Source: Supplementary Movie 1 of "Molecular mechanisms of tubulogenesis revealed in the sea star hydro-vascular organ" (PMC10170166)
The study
The authors use larvae of the sea star Patiria miniata, which are optically transparent, to study how hollow tubes form in an intact animal. The organ studied is the hydro-vascular organ, a tubular coelom whose mesodermal precursors lie at the tip of the growing gut. They combine live imaging with perturbation of signalling pathways.

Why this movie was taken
It is part of the basic description of normal development. One live, immobilised embryo is filmed by bright field microscopy from gastrula to early larva; no treatment is mentioned. There is no fluorescent marker, so the colours carry no molecular information. It is a single panel. Magenta arrows labelled TUBES point to the region of interest; magenta asterisks, present in later frames, mark the tube lumen. The red clock reads hours:minutes:seconds and runs from 0 to about 15 h 12 min. The frame interval is not stated and no scale bar is visible in the frames supplied.

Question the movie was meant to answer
How do the shapes of the gut tip and the tissue around it change over this period, and when and where do tubes become visible?

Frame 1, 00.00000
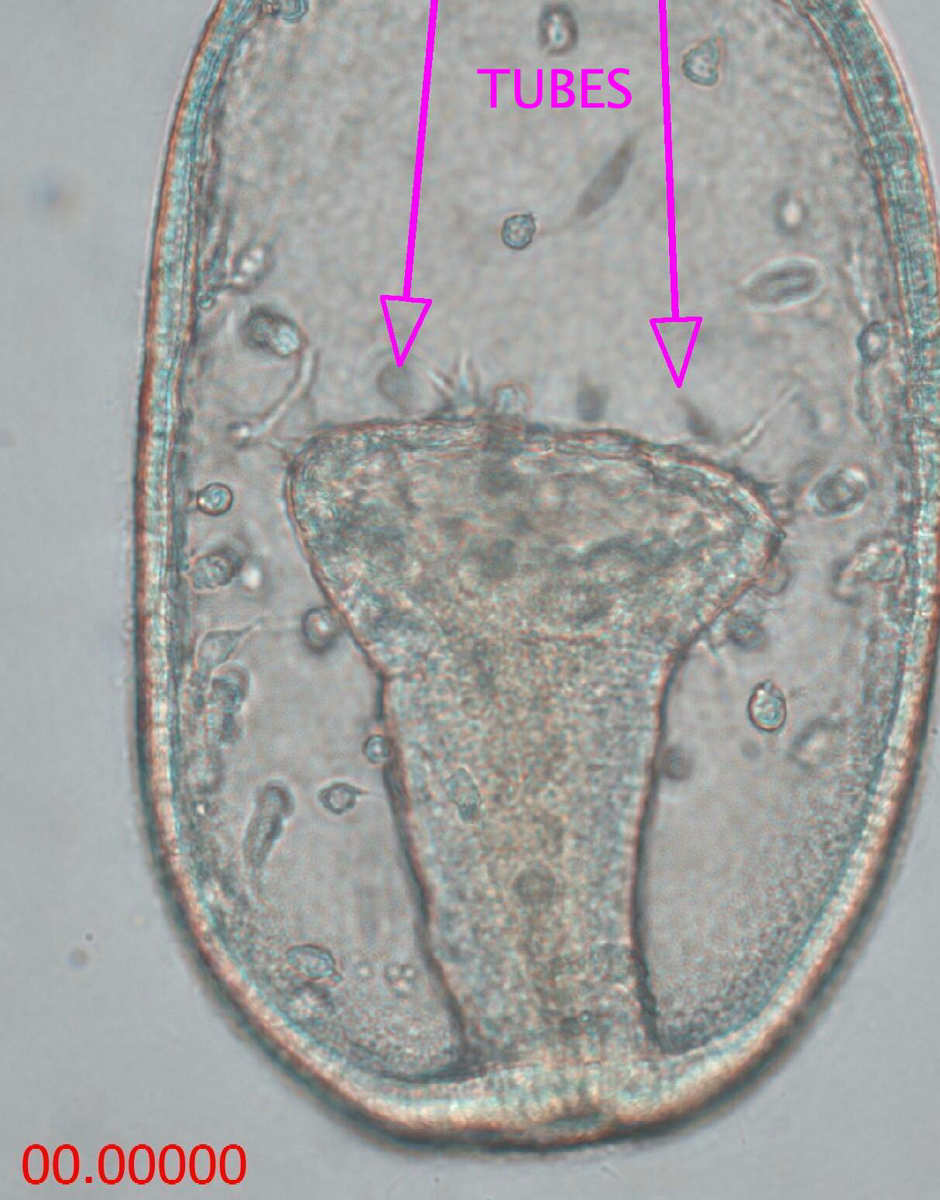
The embryo is a late gastrula, and its gut tip has already ballooned into the mesodermal bulb from which the hydro-vascular organ will be built, though no separate tube exists yet. Ectoderm forms the outer wall around a fluid-filled, matrix-containing blastocoel. The archenteron crosses this space from its attachment at the vegetal end, where the blastopore opens in sea stars.

The gut's two regions already differ. The stalk, presumptive endoderm, is a column with dense, granular walls, whereas the tip is a broad, thin-walled sac with one shoulder on each side. The arrows point to these shoulders, where left and right coelomic tubes are expected to grow out. Their shape suggests that lateral outpocketing has begun, probably through epithelial bending and spreading, perhaps with pulling from outside.

Mesenchyme cells, which in sea stars leave the archenteron tip during gastrulation, are scattered through the blastocoel and along the ectoderm. Some are round, others spindle-shaped, and one on the roof is spiky. The bulb's shoulders also carry fine spikes that seem to start at the sac's own surface. In the authors' fluorescence movies of this organ, actin-rich filopodia extend from the tube epithelium itself, so some of these processes probably belong to bulb cells rather than mesenchyme. They could be exploring matrix or exerting tension; one image cannot distinguish these.

With no treatment applied, the film will show how this single sac is reshaped into tubes, and when a lumen becomes distinct. Bright field shows tissue outlines by refraction, so the cell identities given here rest on anatomy.

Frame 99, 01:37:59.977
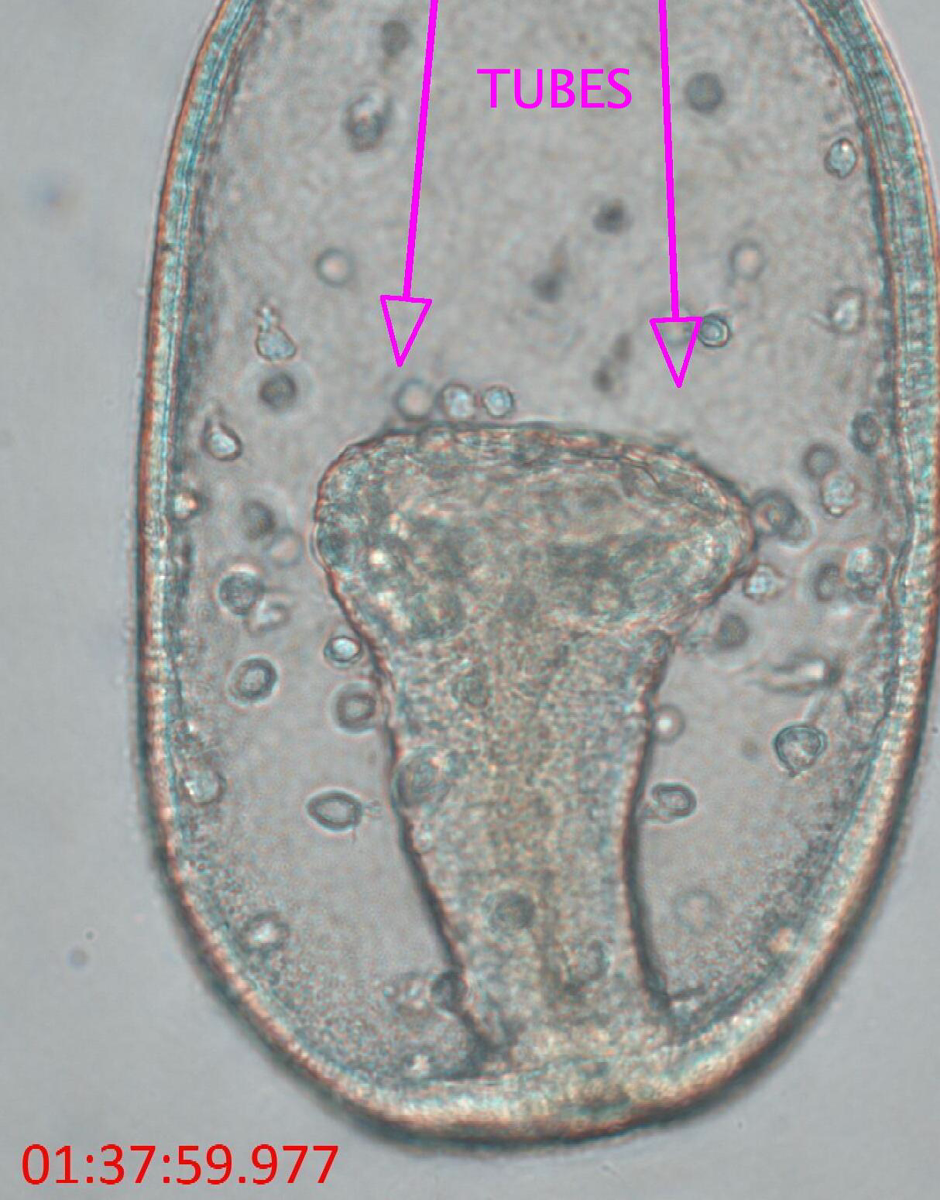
The mesodermal bulb is becoming more compact and its corners are rounding into two lobes; neither has yet lengthened into a tube. Its side-to-side span falls by about a tenth, while the stalk changes little. The lobe walls now look thicker, as would be expected if a stretched epithelium were relaxing or its cells were packing and becoming taller, though a small tilt or focus shift could contribute. The cavity still appears to be shared.

The long processes around the tip disappear, mostly within the first 50 minutes. Those on the shoulders are probably partly filopodia of the bulb's own epithelium. A spiky mesenchyme cell on the roof withdraws its arms and is round by about 28 minutes, and many others round up too, although a few stay elongated. Loss of pulling through these processes could let the bulb retract. One shoulder re-forms a point beside a contacting cell near 1 h 20 min, then blunts again, consistent with brief local traction but not proof of it.

This narrowing weakens my earlier reading of the broad shoulders as outpocketing already under way; some of that breadth may have been temporary stretch.

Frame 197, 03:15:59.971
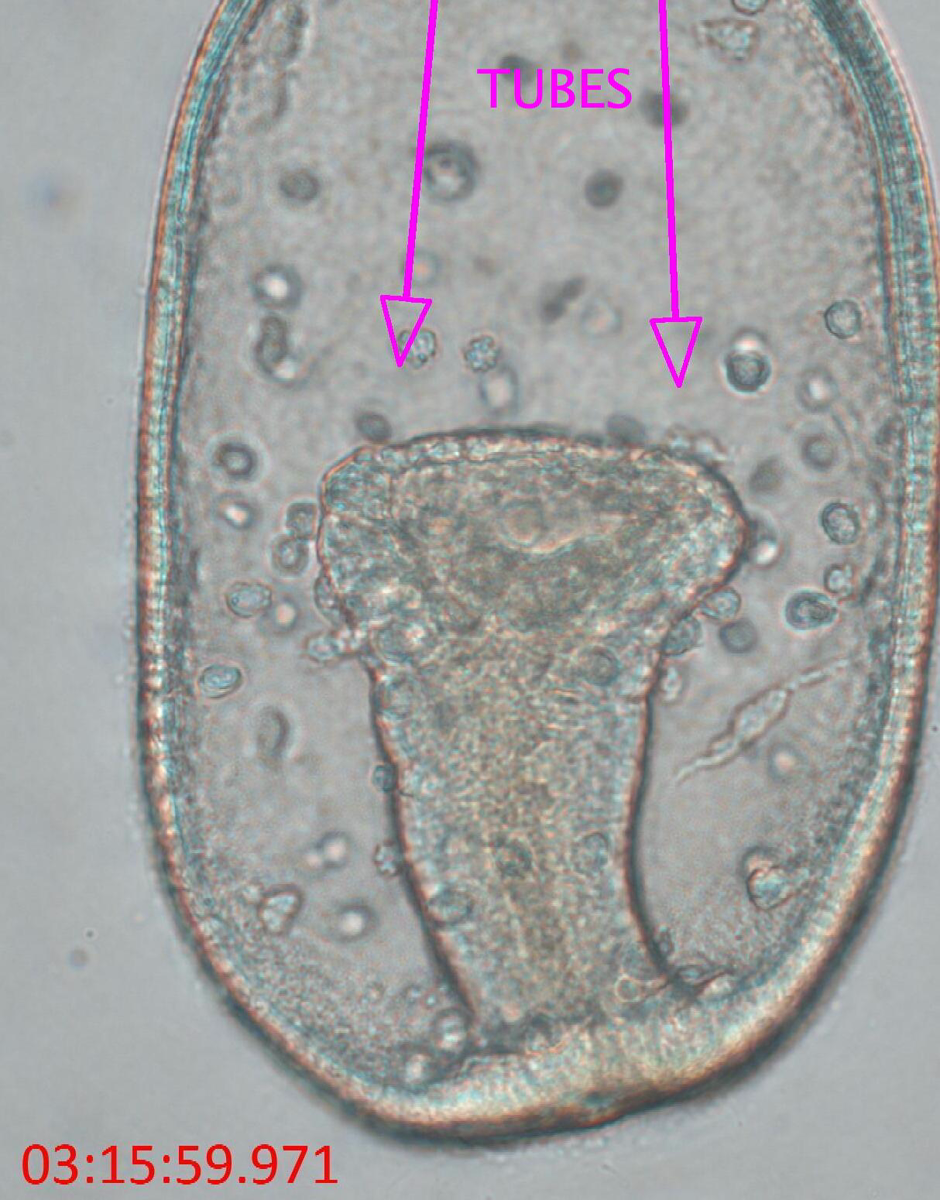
The mesodermal bulb has stopped narrowing and now holds its size while its epithelium becomes better defined; tube outgrowth has not started. Its width changes by only about 2%, so the earlier retraction looks like a brief relaxation rather than continuing compaction. One lateral lobe now shows a thick wall with visible cell outlines, the roof reads as a neat single row of cells, and a clearer line marks the inner surface. The cells may be packing into a more regular, polarised sheet before outgrowth, though a focus change could sharpen the same borders.

The mesenchyme cells stay motile. Two cells leave the roof after about 2 h 12 min, while others gather around the lobes and neck. Beside the stalk, a compact, lobed cell stretches into a two-ended spindle within about 16 minutes. It does not visibly reach the bulb, and the bulb's outline does not follow, so there is no sign here that it pulls on the bulb; it is probably migrating or probing matrix.

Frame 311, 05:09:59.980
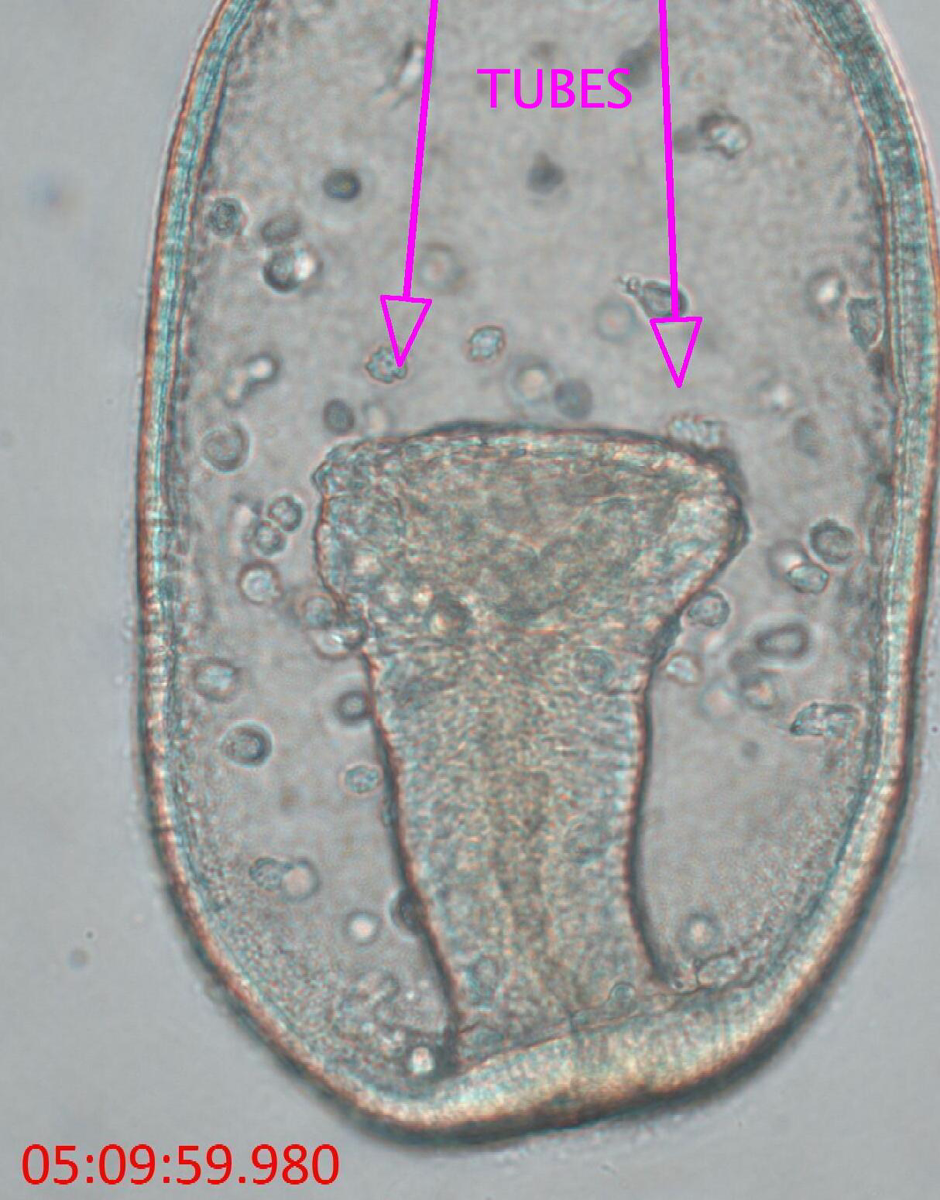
The mesodermal bulb is still in its pre-outgrowth phase: its width stays within a few percent and neither lobe lengthens into a tube. What changes is local. The flat roof meets one lobe at a sharper corner, while the opposite lobe keeps a thick wall tapering toward the neck. From about 4 h 30 min a darker band runs obliquely from the neck toward the sharper lobe, probably part of the shared cavity. The cells may be bending or repacking at these edges, but the embryo makes small turns near 3 h 55 min, 4 h 29 min and 5 h 07 min, and internal shading shifts at each, so the fading of cell outlines in the thick-walled lobe need not be tissue change. In the stalk, pale side walls flank a clearer dark axis, probably the gut lumen between columnar walls.

The spindle-shaped mesenchyme cell supports my migration reading. It appears to shorten within 20 minutes, extend a thin process toward the ectoderm by about 4 h 12 min, then end compact beside that wall, away from the gut. Other mesenchyme cells remain near the roof and shoulders for two hours, so they could be anchored or signalling there, but no bulb deformation follows them.

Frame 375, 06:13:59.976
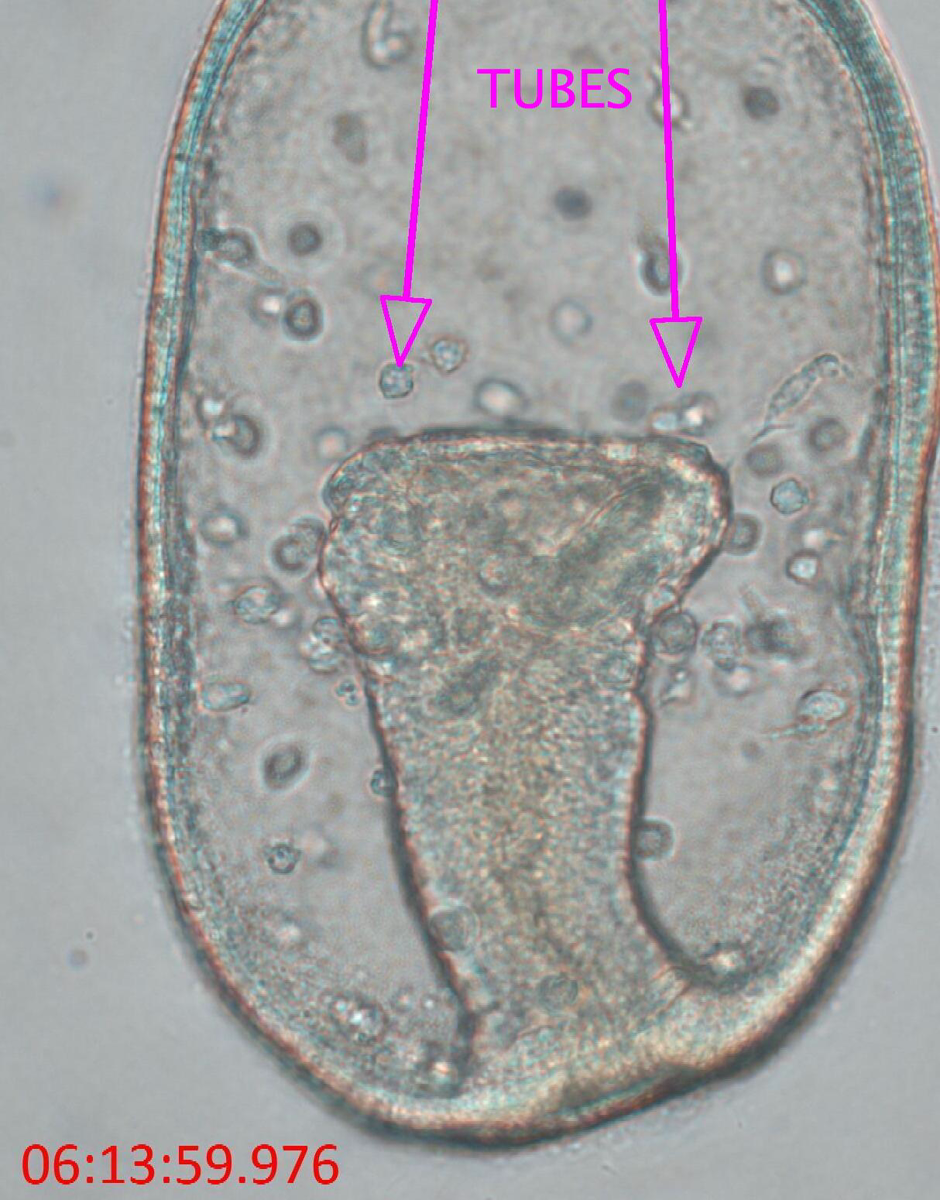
One lateral lobe of the mesodermal bulb is becoming more organised inside, though neither lobe has lengthened into a tube. The oblique dark band that was already faintly present gains a clear boundary from about 5 h 52 min; it runs from the neck into this lobe and persists. It is probably part of the shared cavity becoming distinct, perhaps as the wall cells align around it, but an inner fold or a focus shift could look similar.

The same lobe loses its angular corner and gains an even, thick-walled rounded end, so the sharpening I noted was temporary. Its underside also draws up toward the roof, by about 5% of the bulb's width, which begins to undercut the lobe. The opposite lobe also rounds slightly, and the bulb narrows by about 4%. Repacking of the epithelium could do this, or a small tilt.

Mesenchyme cells keep changing shape: one near the ectoderm elongates, rounds, then stretches a tapered process toward the rounded lobe. No clear contact is visible, and the lobe began rounding before this last extension, so pulling is an unlikely cause.

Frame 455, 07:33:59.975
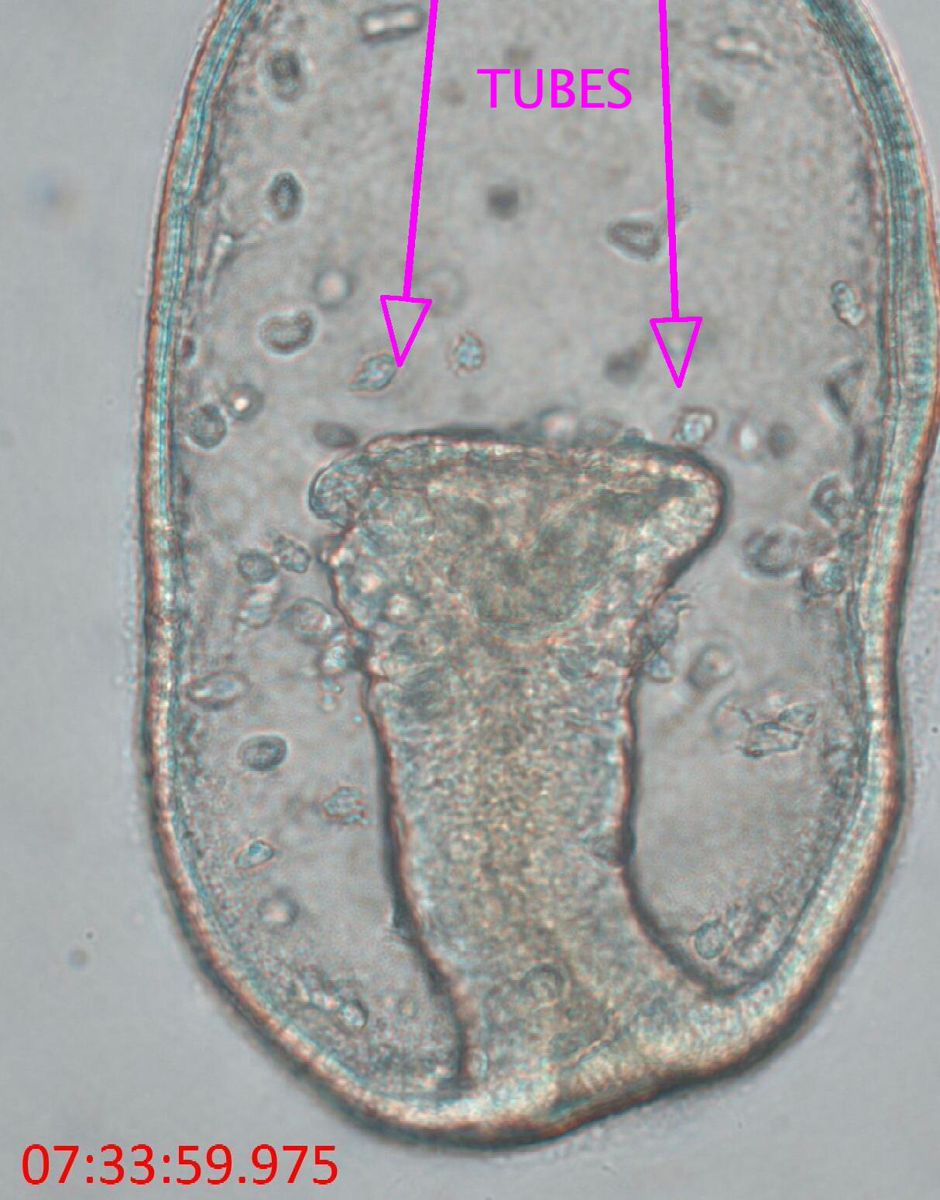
The mesodermal bulb is beginning to stand apart from the gut stalk: its two lateral lobes are becoming more distinct, although its overall width changes by only about 2% and neither lobe has lengthened into a tube. The embryo turns slightly near 6 h 32 min, 7 h 01 min and 7 h 34 min, as mesenchyme cells and cavity shading jump together, so only slower changes are safe to read as remodelling. One upper corner becomes a small overhanging knob with a notch beneath it. It appears abruptly at the first turn, but it remains through the quiet half hour after the second turn, more clearly than before the first, so part of it is real shape. The other lobe's underside keeps drawing up toward the roof, while the neck narrows by about 4%. Local bending of the epithelium or cell repacking could do this without adding much tissue.

The dark zone I placed in one lobe now looks like part of a broader shared cavity. Its spread across the bulb comes with the turn near 6 h 32 min, so it is a new view of that cavity rather than sudden opening. It ends with a rounded floor above the stalk, which may mark the mesoderm–gut boundary.

Mesenchyme cells settle against the neck under the rounded lobe, one with fine processes by the end. They could be pulling or bracing there, but the opposite knob forms without an obvious pulling cell.

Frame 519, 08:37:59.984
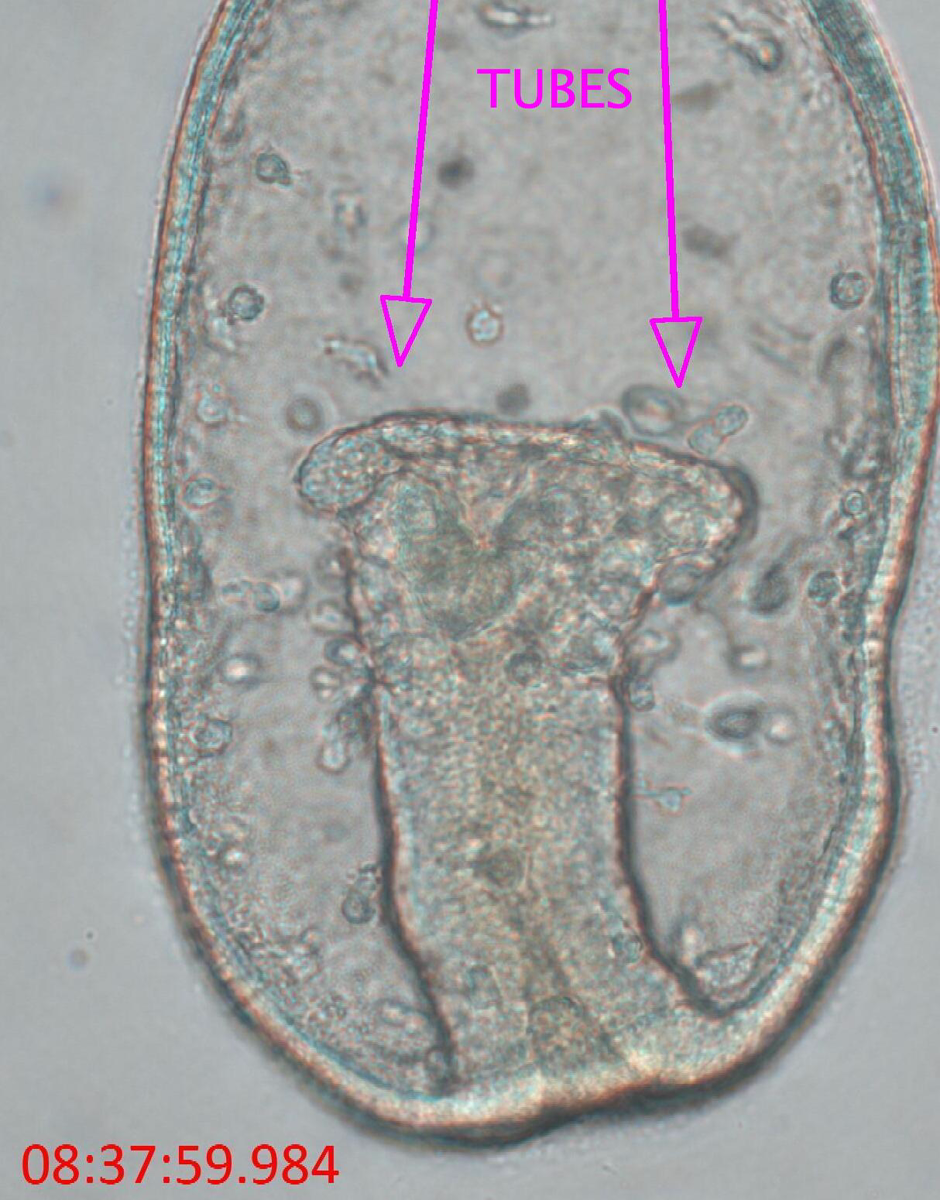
The embryo is rolling to and fro between two views, so the mesodermal bulb's apparent swings in width are not growth and retraction of its lobes. It turns near 7 h 55 min, back near 8 h 12 min, over again near 8 h 25 min and back near 8 h 36 min. Each turn takes about two to four minutes, and mesenchyme cells throughout the blastocoel change place together. The narrow view shows the same span each time, within about 3% from 7 h 58 to 8 h 34 min, so there is no measurable sideways outgrowth there. The wide views gain about 8% from 7 h 54 to 8 h 38 min, but the embryo need not return to exactly the same angle. The small width changes I reported earlier are therefore less secure.

The wide views do show two blunt buds, neither yet a narrow tube. One lobe forms a rounded, cell-rich knob over a deep notch, and the other extends above a concave underside, while the neck narrows by only about 4%. Epithelial bending or cell rearrangement could shape the lobes this way while tightening their bases.

Mesenchyme cells turn over around the neck. One lies against the extending lobe's underside near 8 h 16 min, and a rounded cell is there at the end. They may brace or signal, but no steady pull is visible.

